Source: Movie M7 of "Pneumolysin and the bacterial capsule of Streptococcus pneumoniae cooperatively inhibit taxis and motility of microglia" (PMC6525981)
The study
The authors expose mouse microglia, in acute brain slices, in mixed cultures with astrocytes and in pure cultures, to lysates of Streptococcus pneumoniae with or without the toxin pneumolysin and the bacterial capsule, and examine the shape and movement of the cells.

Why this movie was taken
It is the mock-treated (vehicle, no bacterial lysate) control for a set of movies of isolated microglia, made to see how these cells behave without astrocytes. The cells are primary microglia from newborn C57BL/6 mice, separated by their strong adhesion to the dish (cultures more than 98% microglia). It is a single-panel greyscale transmitted-light movie with no fluorescent marker. Frames are 30 s apart; 120 frames, so about 1 h. Time 0 is the first image after the vehicle was added, with a minimal gap. No clock or scale bar is visible in the frames supplied, and the objective used for this movie is not clearly stated.

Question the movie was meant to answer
How do the shape, the membrane and the position of isolated, mock-treated microglia behave over time?

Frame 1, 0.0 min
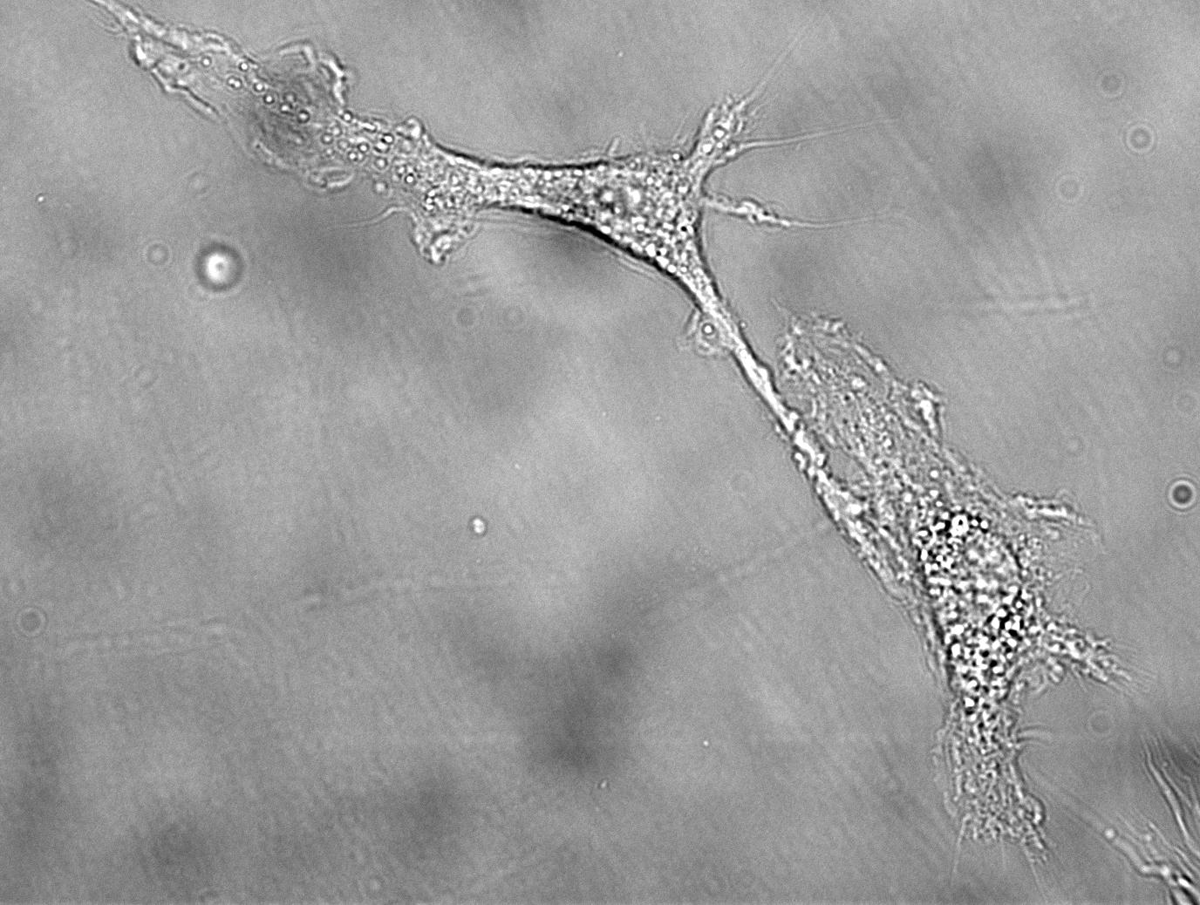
Two primary microglia, the brain's resident macrophages, lie on the dish without astrocytes, and a third just enters the field at its edge. Microglia normally survey their surroundings by extending and retracting actin-driven ruffles, lamellae and filopodia, while adhesions to the substrate and myosin contraction set the cell's shape and pull it along. They also take up fluid and particles into endosomes and lysosomes. Vehicle alone has just been added, so the movie tests how much of this goes on without bacterial lysate or pneumolysin.

Both cells look intact and well attached. One is stretched thin between a flattened, ruffle-edged end containing round vesicles and a long process that reaches alongside its neighbour; its smooth, concave sides suggest tension between adhesion sites. From its granular body, short branches tipped with fine filopodia spread into free space. The neighbour is spread flatter, with broad lamellae, spiky margins and a body packed with refractile granules around the probable nucleus, likely lysosomes or lipid droplets, though contrast here comes only from refractive index. The long process meets or overlaps this cell, but whether they adhere cannot be told. The ruffled edges suggest active membranes; one frame cannot show motion or direction of travel.

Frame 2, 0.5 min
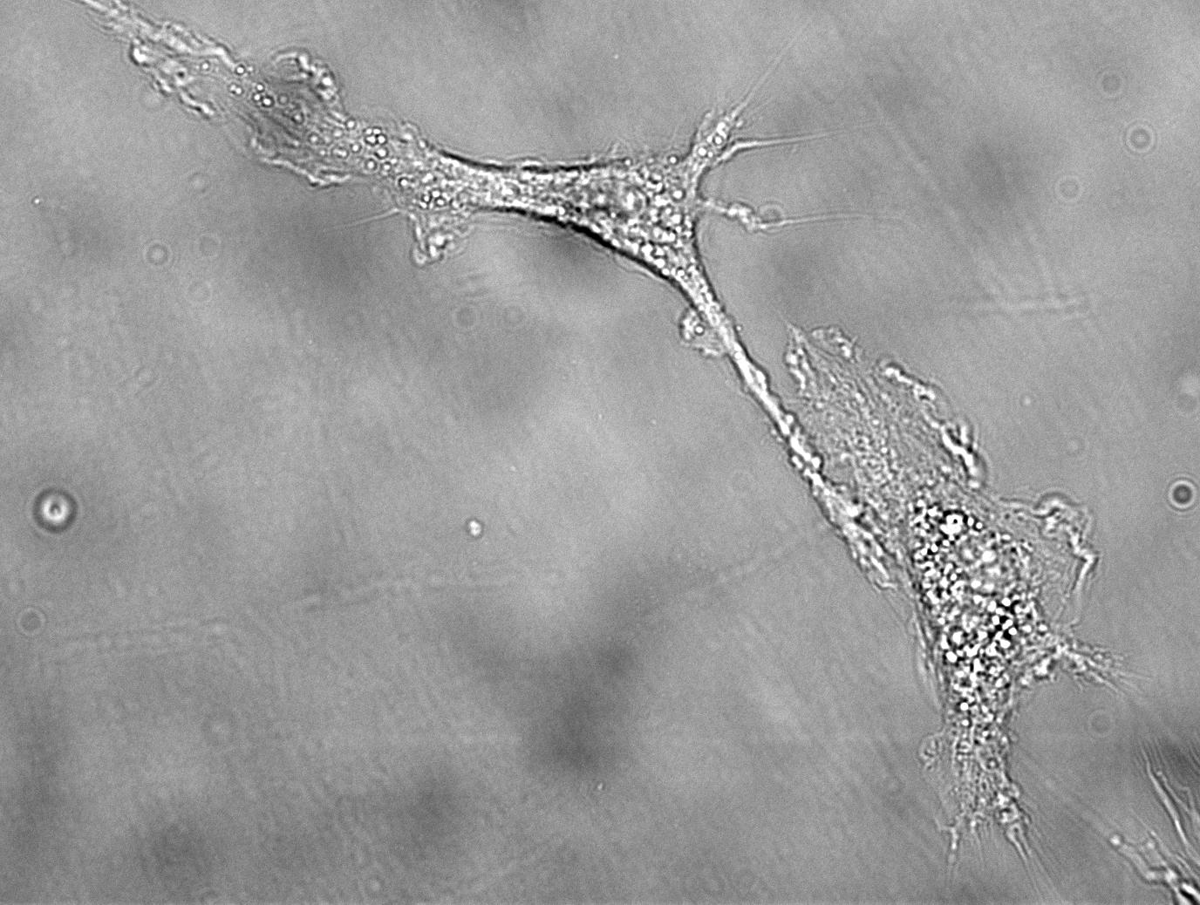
The flatter microglia is pushing out new membrane on its free side, the side away from its neighbour's process. In 30 s, a thin lamella beside the upper body has advanced by a sizeable fraction of the body's width. A second sheet has fanned out where there had been only a narrow, spiky projection. Both end in thick, refractile rims, probably ruffles where the edge folds up off the dish. In other macrophages such sheets are driven by Rac and Arp2/3-branched actin, and their folds can close into macropinosomes, though none is seen closing here.

The granular body barely moves, so this is protrusion without migration so far. The far end narrows into spikes, which suggests slight local retraction.

The stretched cell keeps its tense outline and fine filopodia while its flattened end reshapes its ruffles and a small lobe on its long process swells. Membrane activity therefore occurs without lysate, although a brief response to adding the vehicle cannot be excluded.

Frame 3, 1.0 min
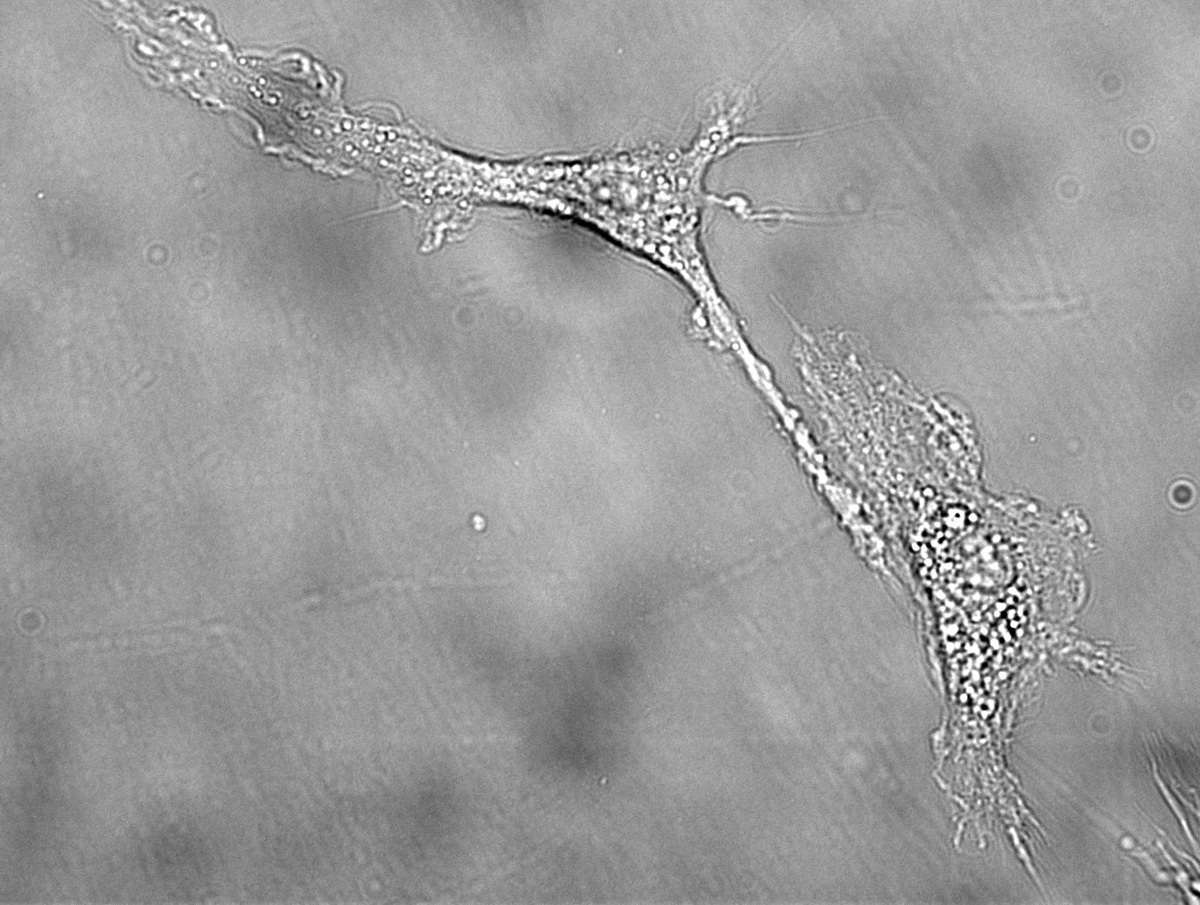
The flatter microglia has stopped advancing and is now remodelling the membrane it pushed out. Its free-side sheets reach about as far as before, but their thick rims have broken up: the upper rim has become rounded folds lying on the sheet, and the lateral one has thinned to a faint edge with a small knot. At the end nearest its neighbour, the upright ruffles have flattened, leaving a thin margin and a clearer filopodium. Probably the actin in these folds is being disassembled or carried rearward; some folds could be closing into macropinosomes, but no sealed vesicle can be followed inward.

The stretched cell does the same on a smaller scale. The lobe on its long process shrinks, so that swelling was a transient ruffle, while a thin veil fans out at the tip of its upper branch. Its taut process and both cell bodies hold position, so protrusion and withdrawal turn over within about 30 s without migration. The granules' sharper ring around the flatter cell's probable nucleus may be a focus change.

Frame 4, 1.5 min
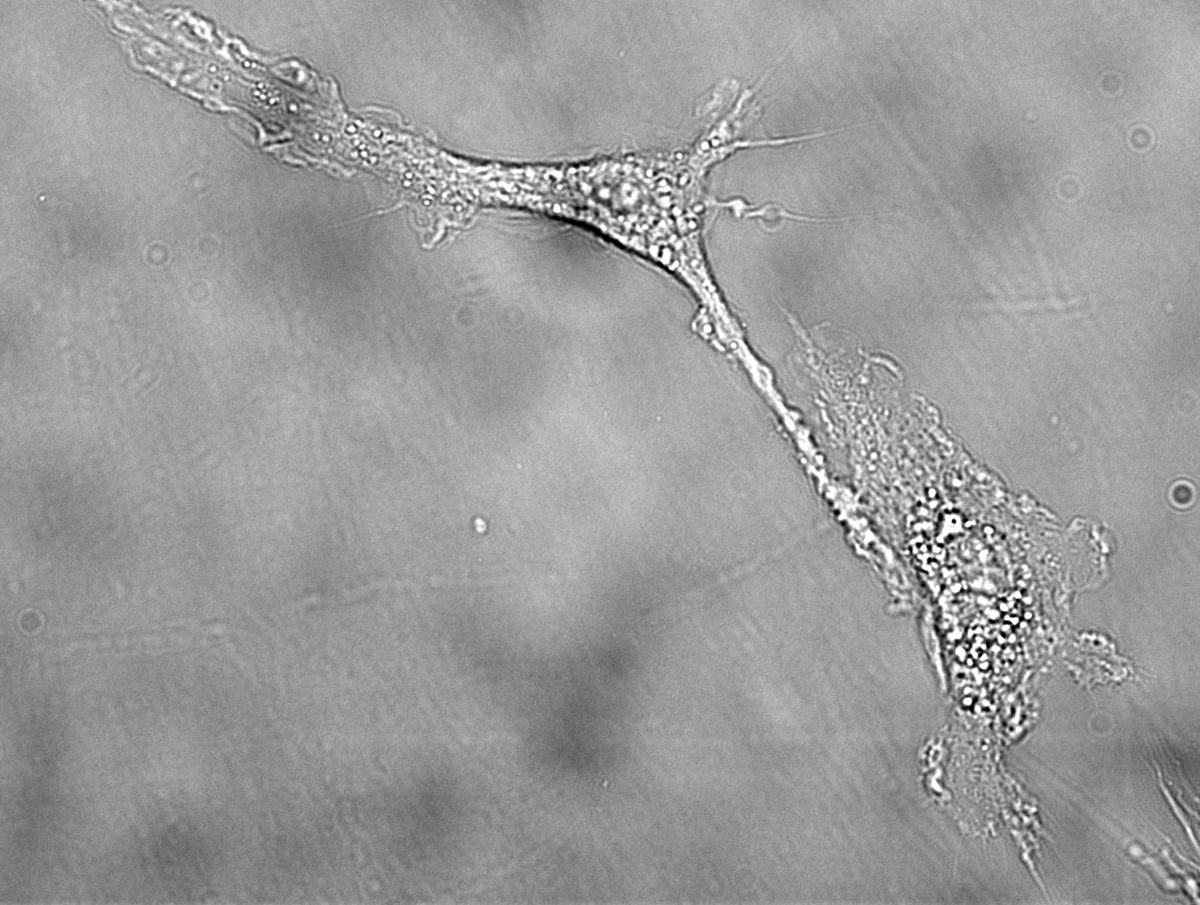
The flatter microglia is now redistributing its protrusion: it withdraws one sheet while pushing membrane out elsewhere. The upper free-side lobe that advanced in the first 30 s, then folded, has been pulled in, leaving a straighter margin and no clear large vesicle. Its folds therefore mostly preceded retraction, although uptake into small macropinosomes cannot be excluded. Meanwhile the lateral sheet reaches slightly farther and regains a thick, curled rim, the spiky projection below it broadens into a ruffled lobe, and new folds rise beside the lower body and at the far end. Actin assembly is probably being switched on and off locally; competition between sites for actin or membrane is possible but untested here.

The granules shuffle within the body, but the probable nucleus barely shifts, so the cell still explores without migrating.

The stretched cell narrows the veil on its upper branch and reshapes ruffles at its flattened end, while its taut process holds, suggesting that its main attachments are stable.

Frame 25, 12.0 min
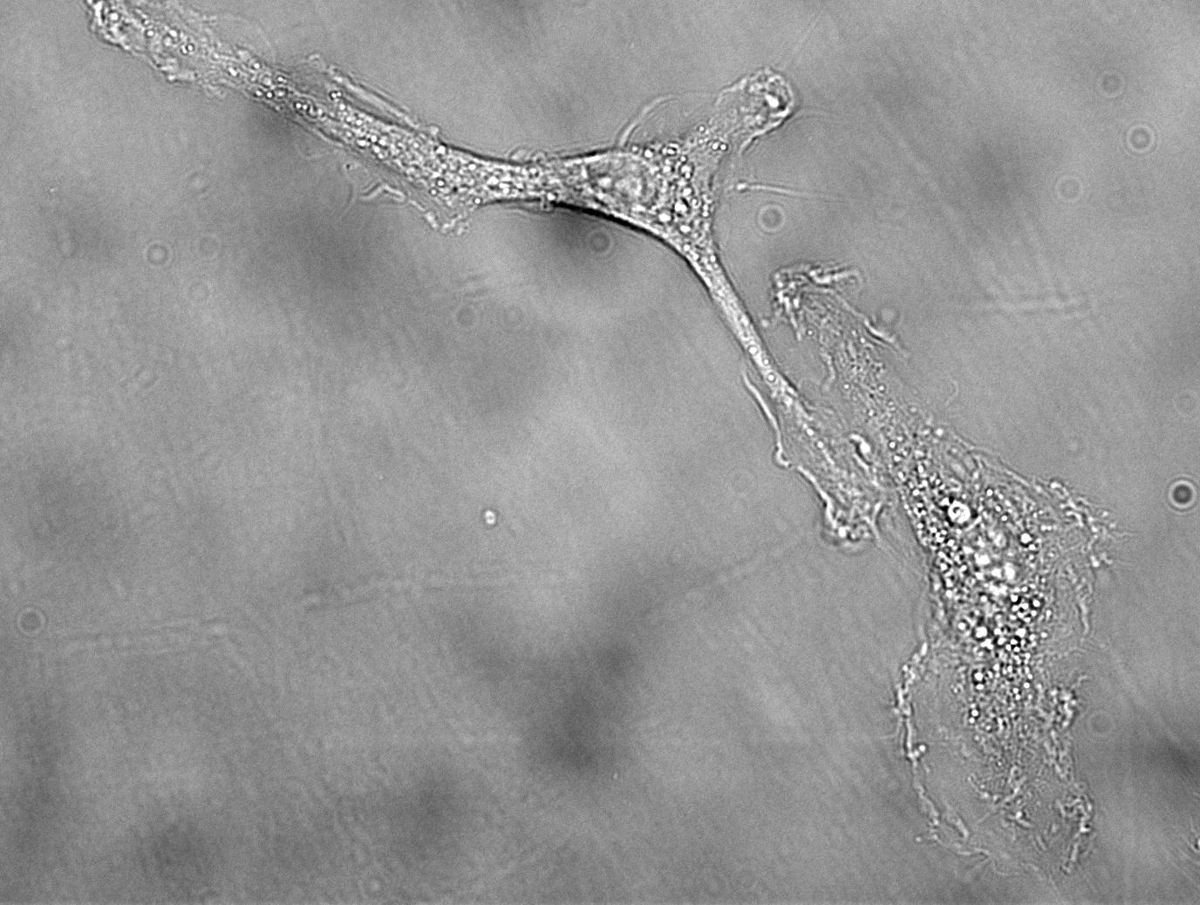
Both microglia have rebuilt their protrusions over ten minutes while their bodies stay almost in place. The flatter cell has replaced its tapering, spiky far end with a broad, thin lamella with a ruffled rim, present from about 5 min and kept since, probably because new adhesions hold it. Its other edges stay changeable: the arm toward the neighbour's body reaches a little farther but fans out and narrows within a minute or two, and sheets keep rising and folding on the free side. Protrusion therefore occurs on several sides, with one lasting gain. Its granules have spread along the body and into the far lamella, consistent with flattening and organelle transport, though focus may contribute.

The stretched cell drew the tip of its long process back from alongside the neighbour's body by about 5.5 min, leaving fine threads, so an anchorage that held through the first 1.5 min was released or rebuilt. The end now fans into a ruffled sheet, and the beaded shaft has become smooth. Its upper branch has thickened into a blunt lobe, and a neighbouring branch has thinned. The third cell has largely withdrawn from the field; a beaded thread from it toward the flatter cell's far end bent slack at about 4.5 min, so it was probably not under tension then.

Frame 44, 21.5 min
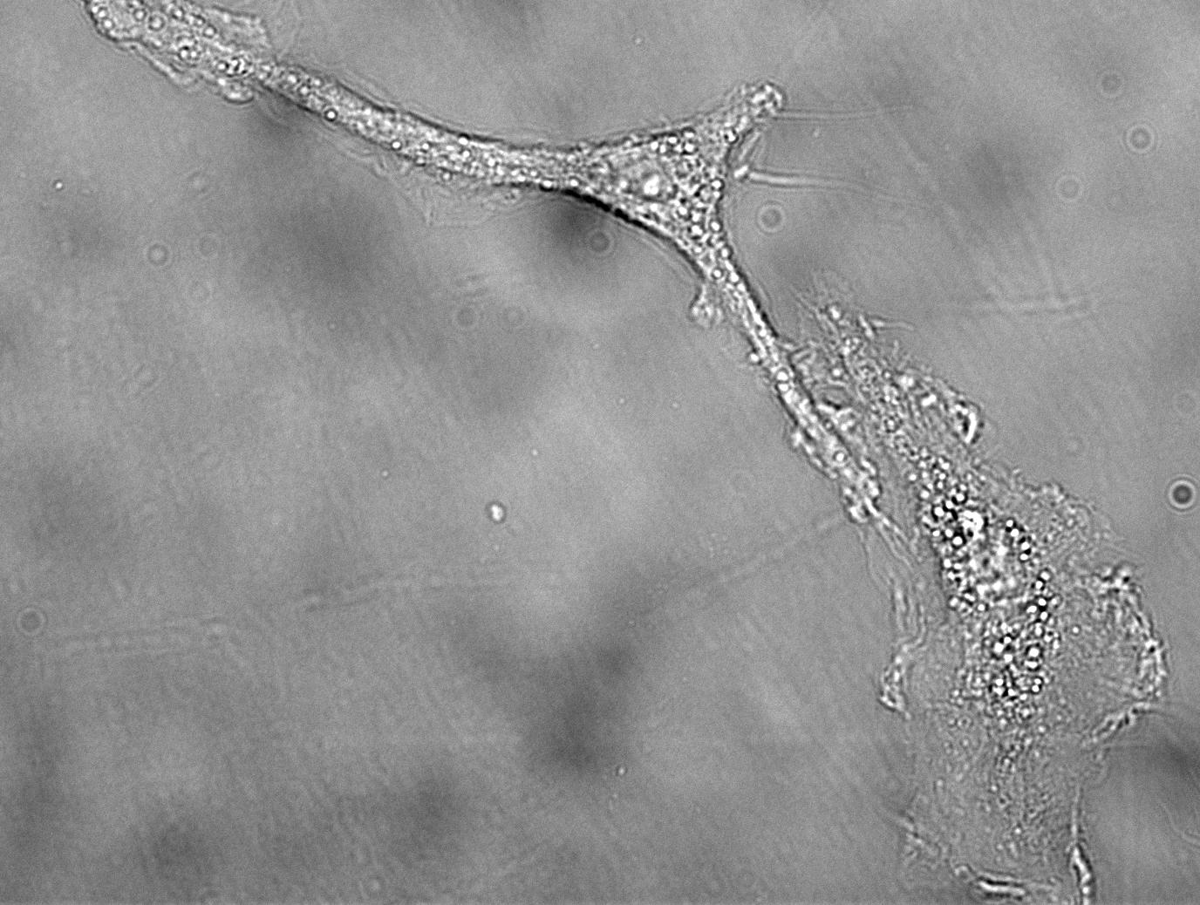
The flatter microglia is now gaining ground at two edges: its far lamella has kept advancing until it leaves the field, and a broad sheet with a curled rim has spread from its free side. Sheets on that side have risen and folded several times since 12 min, so this one need not last. Its arm beside the neighbour keeps its reach but has lost most of the tip ruffles, leaving a thin fringe of spikes. The body barely shifts, so this is still mainly spreading.

The stretched cell has drawn in its sides. The arm toward its flattened end has become a smoother, narrower shaft, with only a faint veil left alongside, and its upper branch lobe has shrunk. This probably reflects lamellar retraction and cortical tension. The process beside the neighbour is thicker and contains more vesicles, and the probable nucleus has edged toward it, suggesting that cytoplasm and organelles are being redistributed. Between about 13.5 and 15 min a large veil unfolded and folded up again beside the base of this process, so the small lobe now there is more likely another ruffle than a bleb. Granule brightness varies with focus, so it does not report their content.

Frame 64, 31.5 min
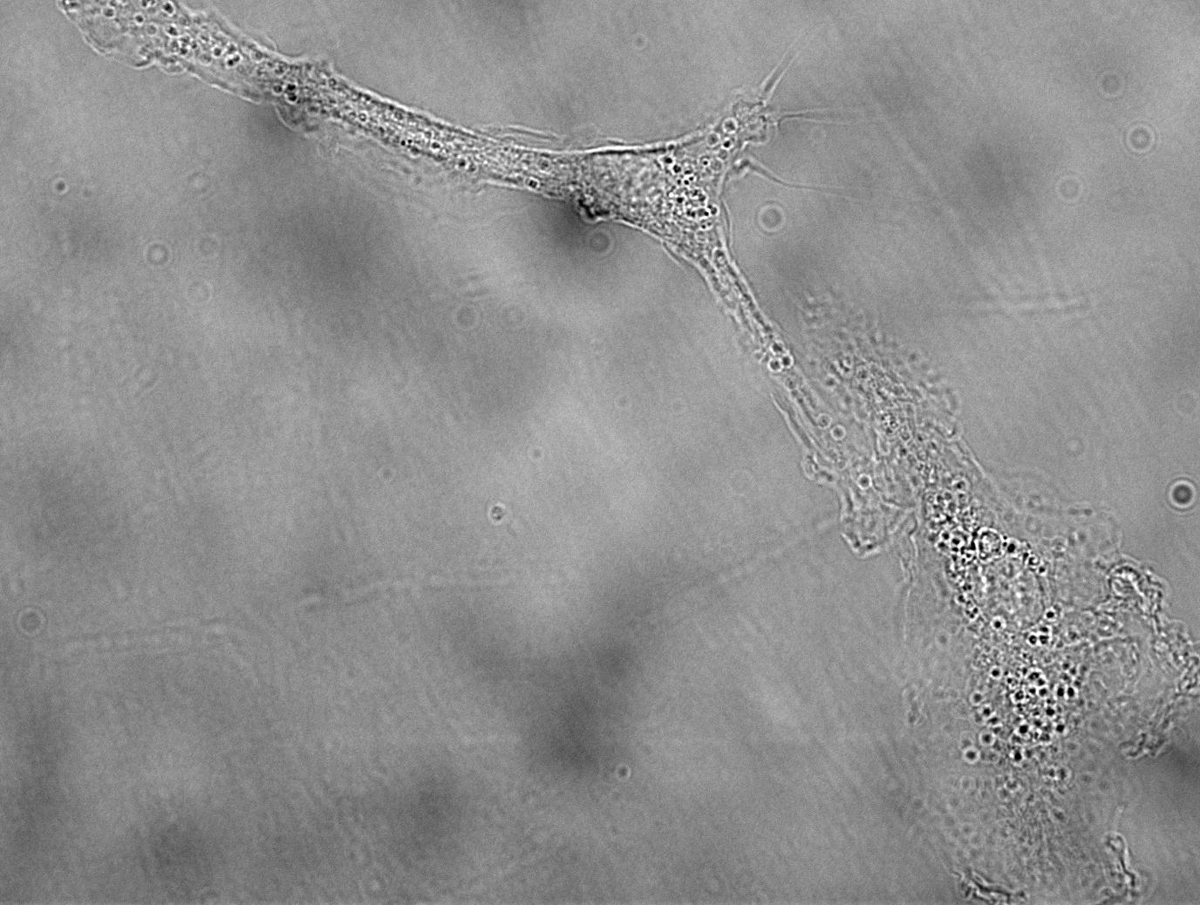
The flatter microglia is now probably beginning to shift its body as well as its edges. Its probable nucleus and much of its granule field have moved a little toward the far lamella, and its free-side sheet has spread to the field's edge behind a newly folded rim. Its arm beside the neighbour stays extended, so spreading still outweighs migration. Actomyosin traction could be drawing the body into the advancing sheet, but the step is small.

The stretched cell has widened the end of its long process into a thin, ruffle-edged lamella beside the neighbour, while the shaft now holds only a few scattered vesicles and the lobe at its base has gone. The vesicle filling I noted at 21.5 min was therefore temporary, and that lobe was reversible. Fine filopodia have also sprouted from the tip of its upper branch, probably from actin bundles.

The granules darken abruptly in both cells and in nearby debris, indicating a focus change rather than altered contents.

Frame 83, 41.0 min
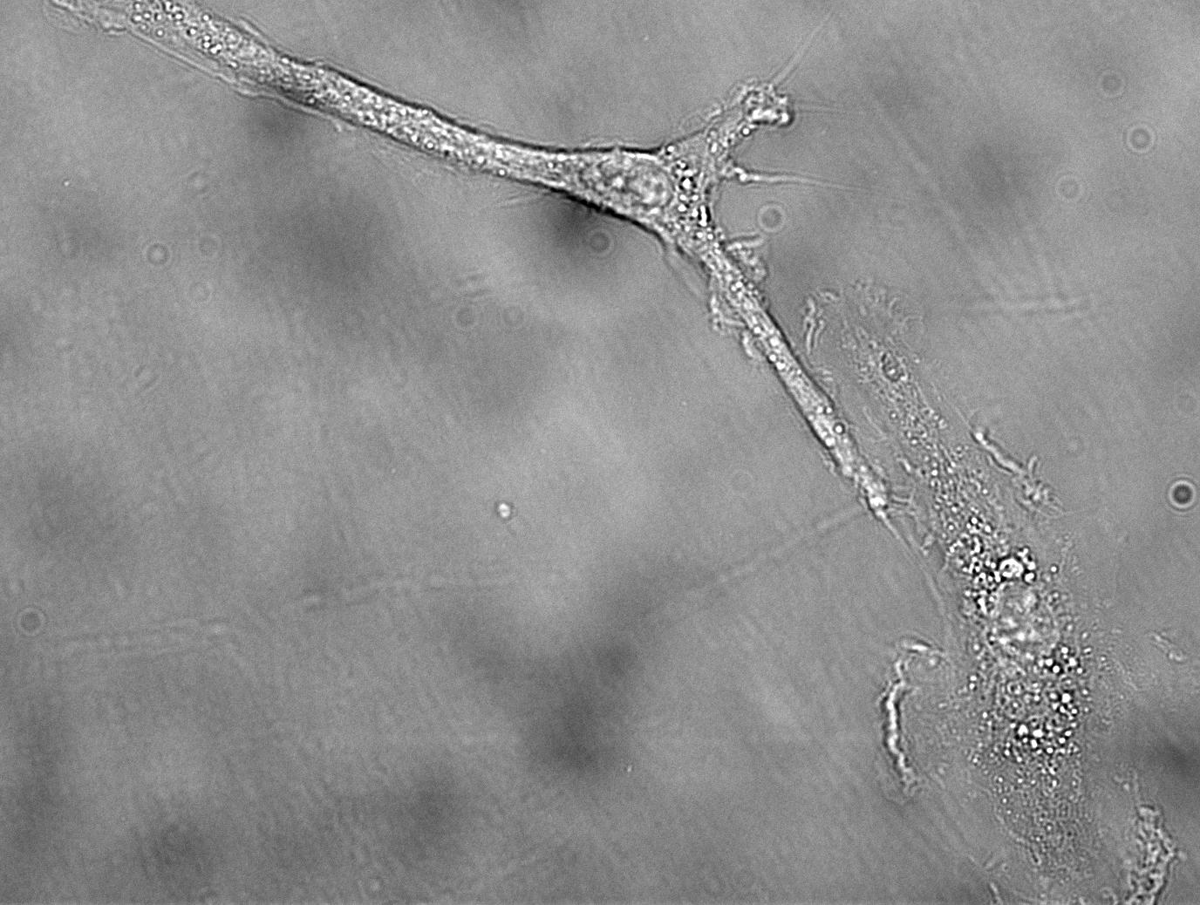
The stretched microglia has drawn itself into a narrower, probably thicker form, replacing the spread end of its long process with a taut rod. The lamella beside the neighbour was still there at about 35 min and narrowed through ruffled stages, yet the process keeps nearly the same reach and ends in a thin thread, possibly a residual attachment. Its arm toward the flattened end has also narrowed. Actomyosin contraction with release of lateral adhesions would explain this, although the clearer oval nucleus and brighter granules mainly reflect a focus change. Small folds have just broken out at the base of the rod, and the upper branches still carry filopodia, one ending in a ruffled knob, so inward contraction and exploration coexist.

The flatter microglia raises and loses thick folded rims on both sides throughout this interval. At this moment most of its free side has none and the opposite side carries a curled ruffle, which shows rapid turnover and not a lasting switch of sides. The nucleus has moved farther toward the far lamella, by roughly 0.4 of its own length, supporting the slow body shift suggested at 31.5 min. Without lysate, these cells therefore stay motile while moving little overall.

